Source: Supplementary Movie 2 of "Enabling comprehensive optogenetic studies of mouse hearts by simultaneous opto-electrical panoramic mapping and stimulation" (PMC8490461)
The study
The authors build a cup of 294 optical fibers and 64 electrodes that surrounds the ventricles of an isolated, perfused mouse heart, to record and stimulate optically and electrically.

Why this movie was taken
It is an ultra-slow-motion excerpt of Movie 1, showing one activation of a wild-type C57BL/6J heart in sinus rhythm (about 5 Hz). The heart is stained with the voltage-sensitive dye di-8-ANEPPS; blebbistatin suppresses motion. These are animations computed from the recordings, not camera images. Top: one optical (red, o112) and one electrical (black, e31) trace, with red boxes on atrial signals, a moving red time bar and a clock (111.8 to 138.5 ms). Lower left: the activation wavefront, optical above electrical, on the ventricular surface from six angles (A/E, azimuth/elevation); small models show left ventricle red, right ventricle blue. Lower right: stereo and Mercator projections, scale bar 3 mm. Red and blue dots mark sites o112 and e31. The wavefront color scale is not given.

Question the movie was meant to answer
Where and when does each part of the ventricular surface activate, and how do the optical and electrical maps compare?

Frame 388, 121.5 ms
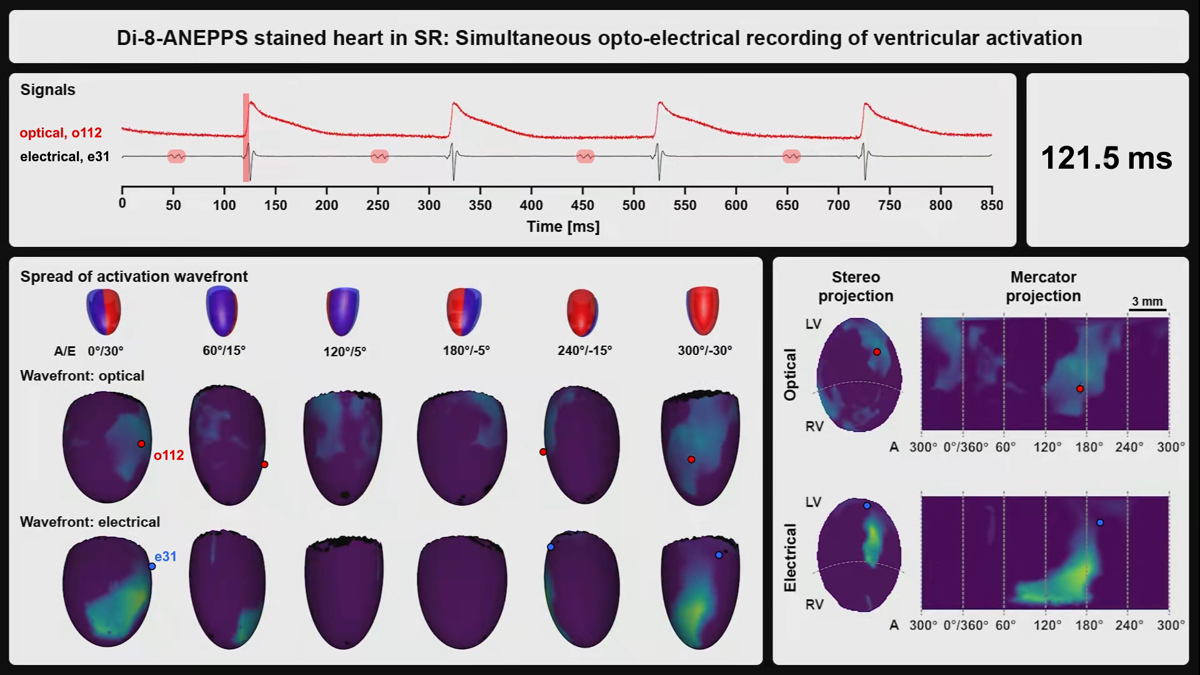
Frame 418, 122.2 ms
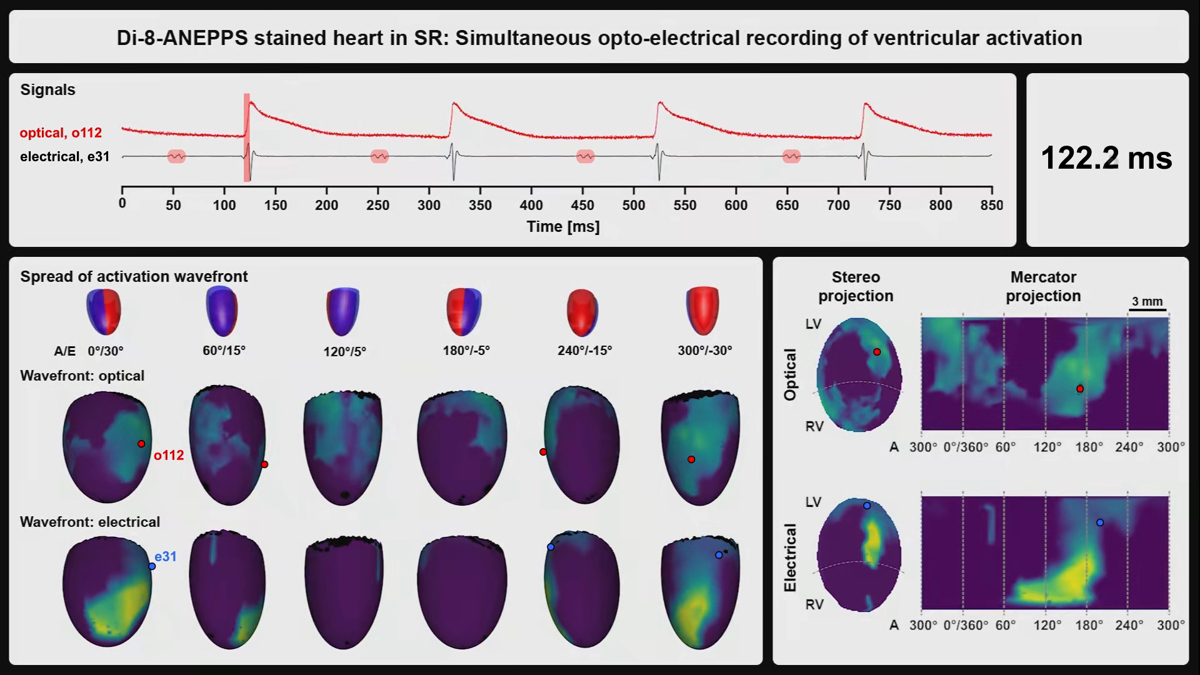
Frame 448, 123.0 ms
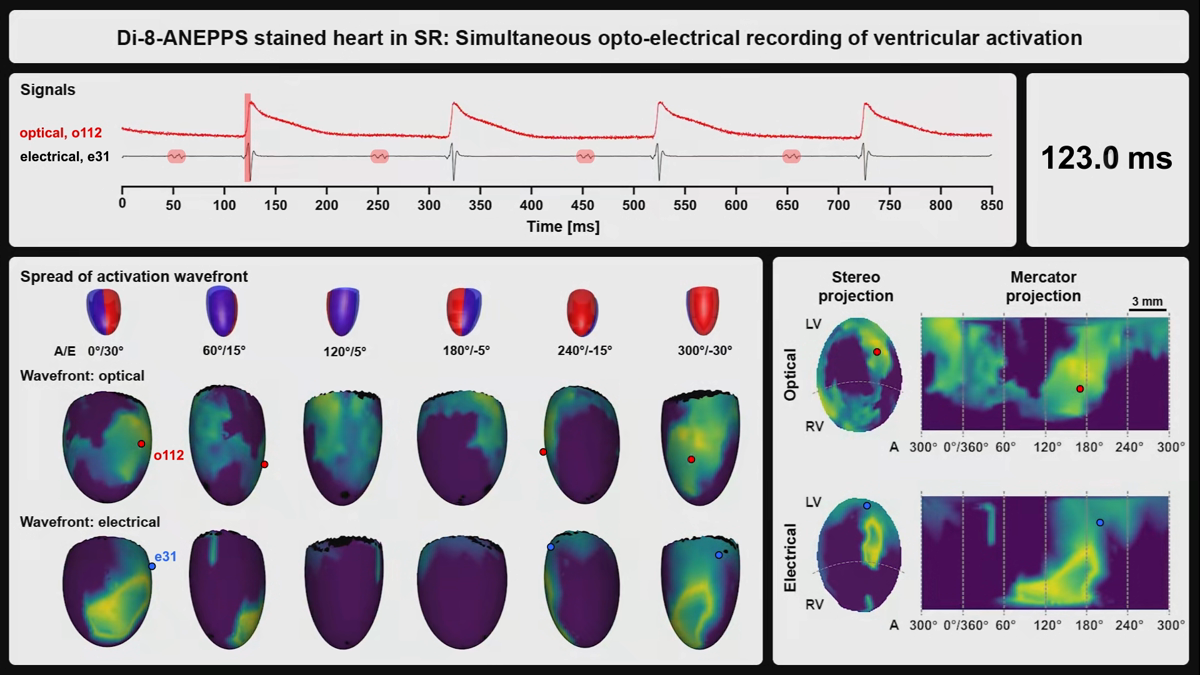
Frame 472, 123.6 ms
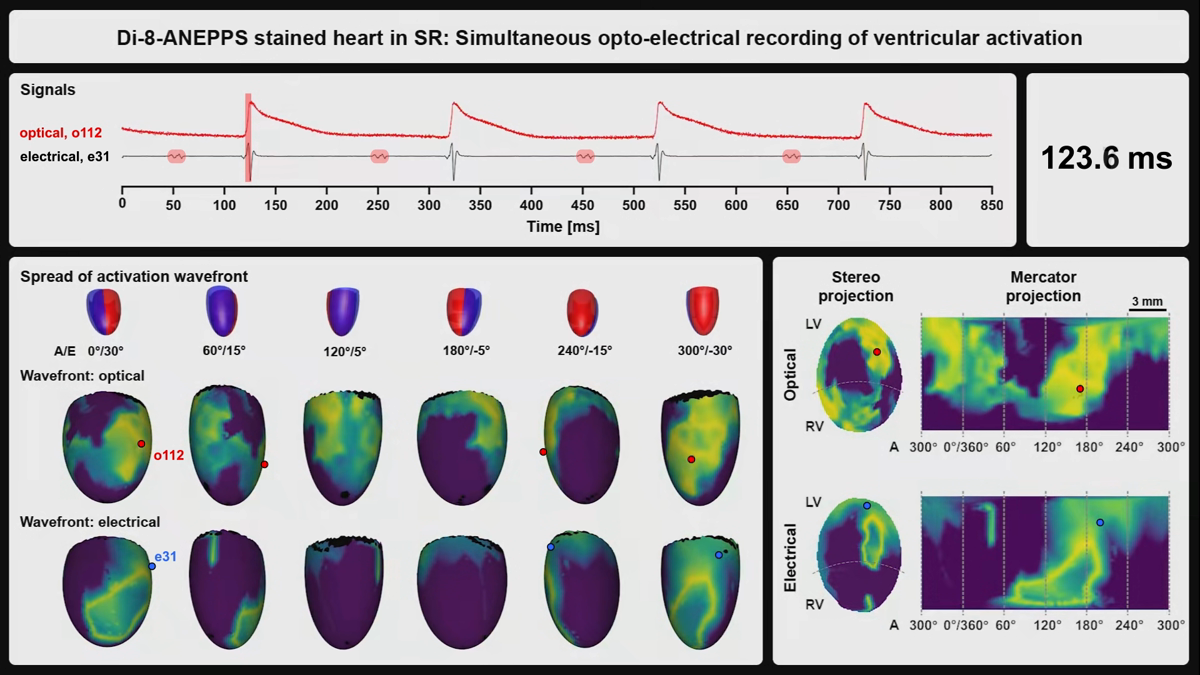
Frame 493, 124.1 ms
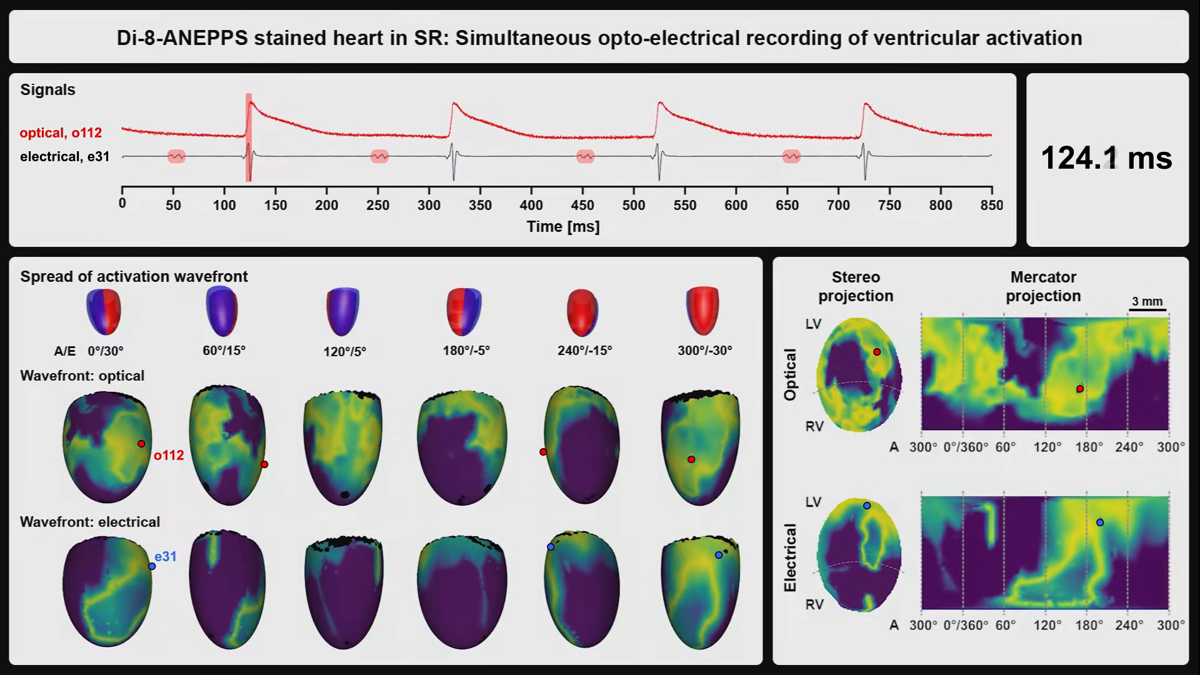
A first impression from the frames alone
One electrical strip on the RV fires early, in step with the dye, inside a wall the electrodes otherwise call late. Seen: a thin longitudinal strip appears electrically at about 121.5 ms and peaks near 124 ms, close to when the dye times the same part of the upper RV. Its sides then open only slowly into a narrow inverted U, while muscle a millimetre or two away stays electrically silent for many milliseconds. Inference: true tissue would need very slow conduction or block on both sides, yet the dye shows no such lines there. The strip is more simply one or a few electrodes that caught the early activation while neighbours were timed late. It therefore acts as an internal control favouring the dye's RV timing, although it could also be a genuine Purkinje-fed breakthrough.

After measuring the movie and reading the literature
Early electrical strip rests on two electrodes
In one mouse heart a thin early-firing strip on the right ventricle appears in the electrical map on all four recorded beats, but its shape is best explained as interpolation between two neighbouring electrodes, so it cannot by itself show that the dye's timing is right and the other electrodes' is wrong.

What could not be tested comes first. No electrogram from the key electrodes is shown for this recording, so the cause of the strip's early timing is unknown. Everything below rests on one heart unless stated.

The strip is real in the pixels. On the upper right ventricle, at Mercator azimuth about 42 degrees, a narrow band of the electrical map begins at 121.9 ms and peaks at 124.4 ms; the dye there peaks at 124.8 ms. To its left the electrical map reads about 132 ms while the dye still reads 124.5. On the LV the two agree to 0.1±0.9 ms. The strip appears on 4 of 4 beats of the same recording.

Its shape is probably made by the map. Registering the electrode layout to marked electrodes puts e1 and e2 near the strip's two ends, 2-4 degrees off its axis. They are the two largest early outliers of 64 sites, by 3.9 and 6.2 ms, in all four registrations tried. Linear interpolation reproduces the RV window at r=0.78 with them and 0.57 without. This test is partly circular because it samples the rendered map, and its error is 1.7 ms. Straight ramps alone would not separate interpolation from steady conduction. Still, with a 1.18 mm resolution, the slowly opening inverted U is no evidence of slow conduction.

The electrodes are probably sound: impedance is low, and three other, paced hearts are late there. In the ReaChR heart e1's site is early in 3 of 3 sinus beats and late in 2 of 2 paced beats; e2 is not early. A fault in this recording alone is not excluded.

Two readings remain. A real breakthrough may lie at the RV base, where the paper reports one on the posterior side. Or these electrodes were timed on an early, perhaps septal, component and their neighbours on a later one. The paper shows such mixing for dye, and one e2 trace from a paced heart has two deflections. Far-field mistiming is a known pitfall.

The reader's further step, that the strip vindicates the dye, does not follow. Only 2 of 14 RV sites match the dye within 1.5 ms (4 of 14 under shifted registration), and agreement is not independent if both see the septum. In Fig. 2f a basal patch at a similar place is early electrically but late in dye, the opposite pattern.

The text pairs Movies 1-2 with Fig. 2f, yet the movie times the dye early over the RV and the figure late. The reason is not stated.

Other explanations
1. Genuine basal RV breakthrough under e1 (and e2), about 35%. For: 4 of 4 beats; in the ReaChR heart e1's site is about 3-5 ms earlier than both sides in 3 of 3 sinus beats but late in 2 of 2 paced beats, so it follows activation; the paper reports an early basal-posterior RV breakthrough. Against: 0.6 ms/px at about 0.08 mm/px implies about 0.13 m/s, below the paper's 0.32-0.83 m/s (inference, and the slope is itself interpolated); e2 is not early in the ReaChR heart; in Fig. 2f a small basal patch at a similar place is early electrically but not optically.
2. Defective or mislabelled electrodes, about 10%. Against: both have low impedance, and the site is late in maps of 3 paced hearts. Limit: those are other hearts, so a fault in this recording alone is not excluded.
3. Rendering or video glitch, under 3%. Against: present on 4 of 4 beats and in 3D, stereo and Mercator views.
4. Misregistered or mirrored dye map: best r 0.145 versus 0.142 unshifted, so no gain. The low correlation itself shows how poorly the two maps agree overall.

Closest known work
Nearest: PMC8490461 (opened), the source: same method, septal crosstalk and a basal RV breakthrough stated. What is left is only a reading caution: the strip and its dependence on two electrodes are not mentioned.
PMC11962970 (opened passages): clinical atrial mapping where steepest-negative-slope unipolar timing picked far-field deflections, mixing wrongly and rightly timed points and distorting a conduction gap. Same kind of error; differs in chamber, species and device.
PMC4157545 (opened passages): wild-type mouse hearts typically show two sinus-rhythm epicardial breakthroughs, described for LV and RV on the anterior surface. Supports RV breakthroughs in general, not this strip.
PMC7957598 (opened passages): mouse LV breakthroughs mostly apical, 30% of 10 hearts higher; no RV activation maps seen in the passages.
PMC4400155, PMC6798176, PMC4164003 (search listing only, not opened): depth averaging and scattering shape optical upstrokes.

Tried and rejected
Rotating or mirroring the dye map against the electrical map: no gain. My first reconstruction moved e1 and e2 3 px onto the strip; repeating it unadjusted and with uniform shifts gave the same ranking. Straight ramps as proof of interpolation: dropped, because steady conduction gives them too. Stuck-electrode test in paced hearts: no early strip, but other hearts. Five literature searches, matching titles and abstracts only, found no report of such a strip.

